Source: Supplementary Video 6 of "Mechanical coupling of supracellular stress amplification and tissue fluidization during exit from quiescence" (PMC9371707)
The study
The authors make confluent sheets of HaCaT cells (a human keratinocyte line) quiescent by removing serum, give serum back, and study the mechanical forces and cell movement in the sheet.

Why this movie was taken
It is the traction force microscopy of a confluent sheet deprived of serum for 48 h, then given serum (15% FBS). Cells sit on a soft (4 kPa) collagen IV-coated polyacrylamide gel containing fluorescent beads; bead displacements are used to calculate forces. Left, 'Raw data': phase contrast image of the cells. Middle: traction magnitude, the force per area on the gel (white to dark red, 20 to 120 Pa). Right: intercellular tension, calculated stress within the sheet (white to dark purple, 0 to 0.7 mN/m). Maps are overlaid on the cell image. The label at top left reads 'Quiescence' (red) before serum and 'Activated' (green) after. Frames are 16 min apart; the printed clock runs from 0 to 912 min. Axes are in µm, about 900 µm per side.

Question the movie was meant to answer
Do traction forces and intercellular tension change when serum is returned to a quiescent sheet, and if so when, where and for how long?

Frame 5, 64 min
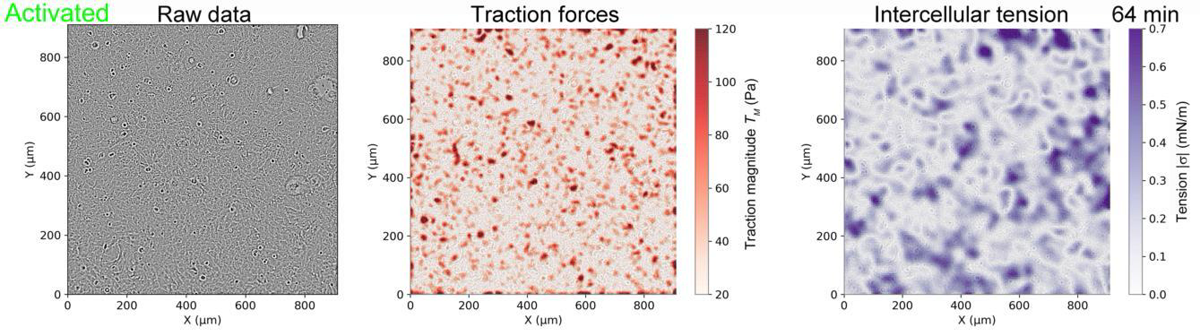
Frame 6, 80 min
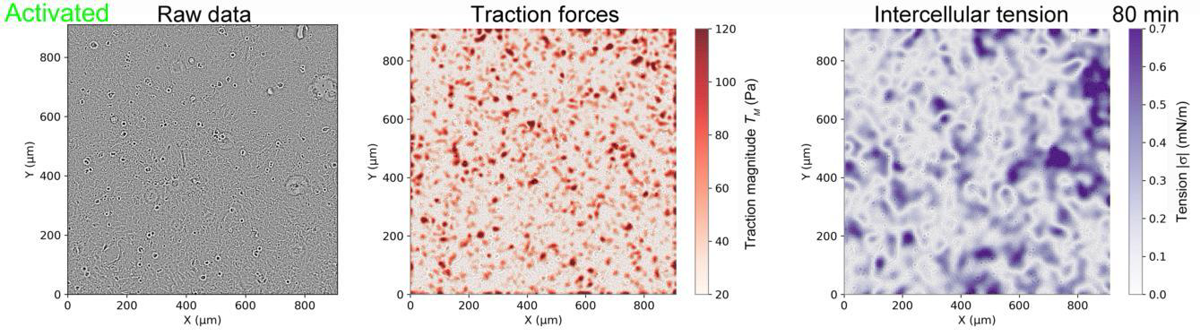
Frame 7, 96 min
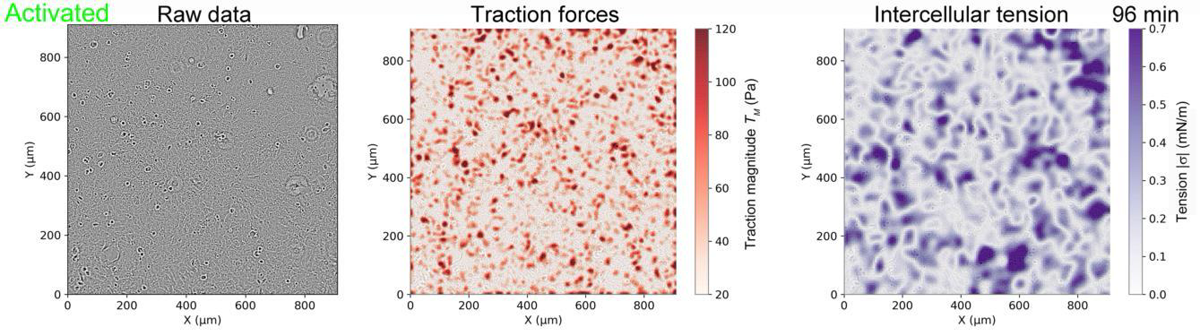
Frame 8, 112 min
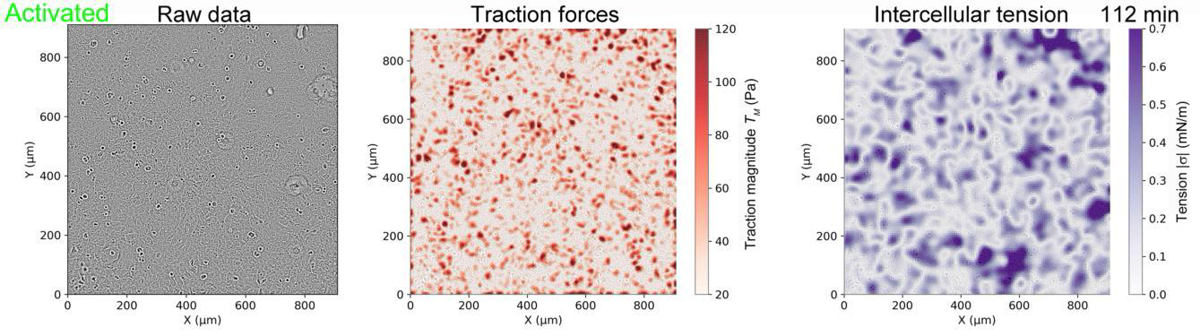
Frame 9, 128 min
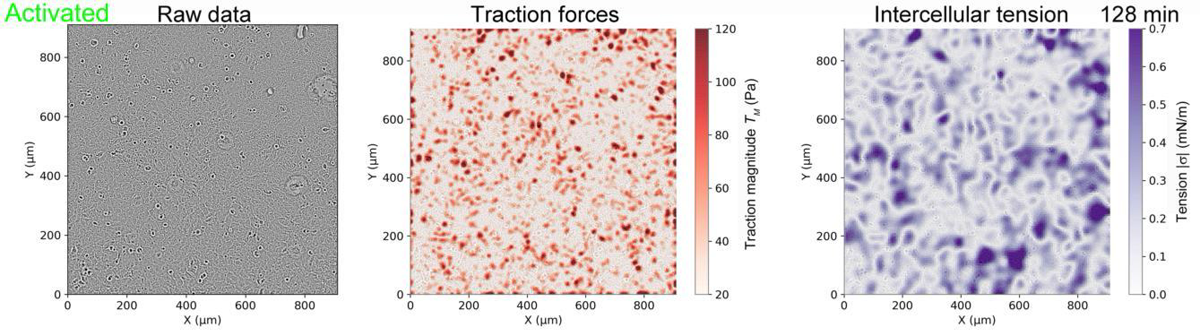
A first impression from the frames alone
The resting sheet starts contracting everywhere within one 16-min interval, with no front, and peaks about 30 min later. Seen: at 48 min only a few cells pull on the gel. At 64 min cell-sized traction spots of 40-120 Pa fill the field, with tension patches near 0.7 mN/m, and traction area still rises to about 35% at 96 min. Established: Rho-ROCK can activate existing myosin in minutes. Inference: each cell probably responds directly to soluble serum factors, because a signal relayed cell to cell should leave a front or lag. Caution: the cell image changes texture at the same frame, so refocusing or medium exchange could add apparent bead displacement, although hours of gradual decay argue against a pure artefact.

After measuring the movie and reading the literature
Serum makes a resting skin-cell sheet contract everywhere
In the one field shown, returning serum to a resting layer of human skin cells makes small contractile spots appear in every part of the field by the first image taken afterwards; they strengthen over about half an hour and fade over hours, which is the main result of the paper the movie comes from.

The claim that matters most, that each cell answers serum directly rather than by relay, is untested: no image exists for up to 30 min around serum addition, and no serum-free change, single-factor or cell-free arm was found. What follows is 1 field in 1 movie, plus the authors' plots.

Seen: before serum, 0.3-0.7% of the traction map exceeds about 40 Pa. In the first frame after serum it is 18%, and two frames later 25%, falling to half by 272 min. Tension also peaks in frame 7. Spots go from 6 to 253 and 36 of 36 tiles are active at once. No plane or radial gradient is detectable in frame 5 or in the fraction of peak reached (p 0.25 and 0.90), although tile ratios scatter from 0.42 to 1.44. The traction pattern is replaced between frames 4 and 5 (correlation 0.18), then stable (0.85-0.88); tension takes about two more frames to settle. The first reader saw what is there.

A correction: frames 4 and 5 look like the -10 and +20 min panels of Fig. 2, and imaging was paused for addition. The step took at most about 30 min, not a proven 16. This field then peaks about 50 min after serum, later than the 10-30 min in the text.

Artefact? The phase image changes texture at the same frame (correlation 0.23), without shift. Against artefact, serum on unstarved sheets leaves tension flat and latrunculin A nearly abolishes the rise. On the other side, Y-27632 and blebbistatin lower the peak but leave a several-fold rise from a lower baseline, and SMIFH2 leaves a spike. Control liquid addition also gave a transient in endothelial islands. Actomyosin contraction is the sound explanation; a small handling contribution is not excluded. Myosin phosphorylation within 30-120 s of serum in smooth muscle makes the speed ordinary.

The authors' amplification of old sites is partly visible: resting hot spots are enriched (49% against 18 +/- 8%), yet only about 8% of active area lies beside them, and resting tension does not predict tension at frames 5 or 6 (p 0.10, 0.41). The display hides forces below 20 Pa, so this does not refute their vector analysis.

Field-wide onset, peak and decay are the source paper's headline result. Nothing of the observation is new; the relay question stays open.

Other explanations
1. Fast cell-to-cell relay finished before the first image: about 15%. For: up to 30 min unobserved, and a signal at tens of µm per minute would cross a 0.9 mm field. Against: no residual gradient or lag in the frame5/frame7 ratio, which is blind to earlier times. Not testable here.
2. Serum arriving as a mixing front, with direct response: about 8%. One volume of 30% FBS medium was added. Same lack of time resolution.
3. Medium-addition or focus artefact as the main cause: about 5%. For: phase texture changes at the same frame; the SMIFH2 arm spikes briefly at addition; residual rises remain in the Y-27632 and blebbistatin arms. Against: 0 h-starved sheets given serum stay flat; latrunculin A nearly abolishes the rise under the same addition; the pattern persists for hours; z-stacks were projected and registered against a trypsin reference. A small transient share of frame 5 is not excluded.
4. New contractile machinery by gene expression: about 2% for the onset. Against: 18.2 of the 24.7% peak area is present in the first frame after serum.

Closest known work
Nearest: PMC9371707 (opened), the source itself: same onset, peak, decay and inhibitor arms. Nothing of the observation is left as new; only the unresolved relay question and the clock mismatch remain.
PMC9232152 (opened): TNF-alpha on endothelial islands; traction rises by 4 min and peaks about 20 min (21%). Different cells and stimulus. Control liquid addition also gave a transient stress peak.
PMC6910671 (opened): serum on starved arterial smooth muscle; abstract reports myosin light chain phosphorylation peaking within 30-120 s, ROCK and ZIPK implicated. No traction in passages read.
PMC6131553 (opened): same group, same HaCaT starvation and serum system; sheet-wide motility, EGFR dependence; no traction time course in passages read.
PMC2213650 (opened): myosin phosphorylation assay; passages read held no serum time course.
PMC9520027 (abstract in search only): LPA in serum acts on epithelial junctions.

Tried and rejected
First colour inversion returned no output and was redone with a KD-tree; its values carry an offset from the grey overlay, so colour excess was used. A check stopped with an error in its last, registration part; that part was rerun in a check. Optical flow on actin movie sm03 was flat (0.27-0.35 px per frame) from its first frame, with no pre-serum frames and no positive control, so it says nothing about onset. Some edge-of-map spots are probably boundary artefacts; 6 px were trimmed for tile, correlation and spot tests, not for the area series. sm01 and sm02 sample every 80 min and do not resolve the step.

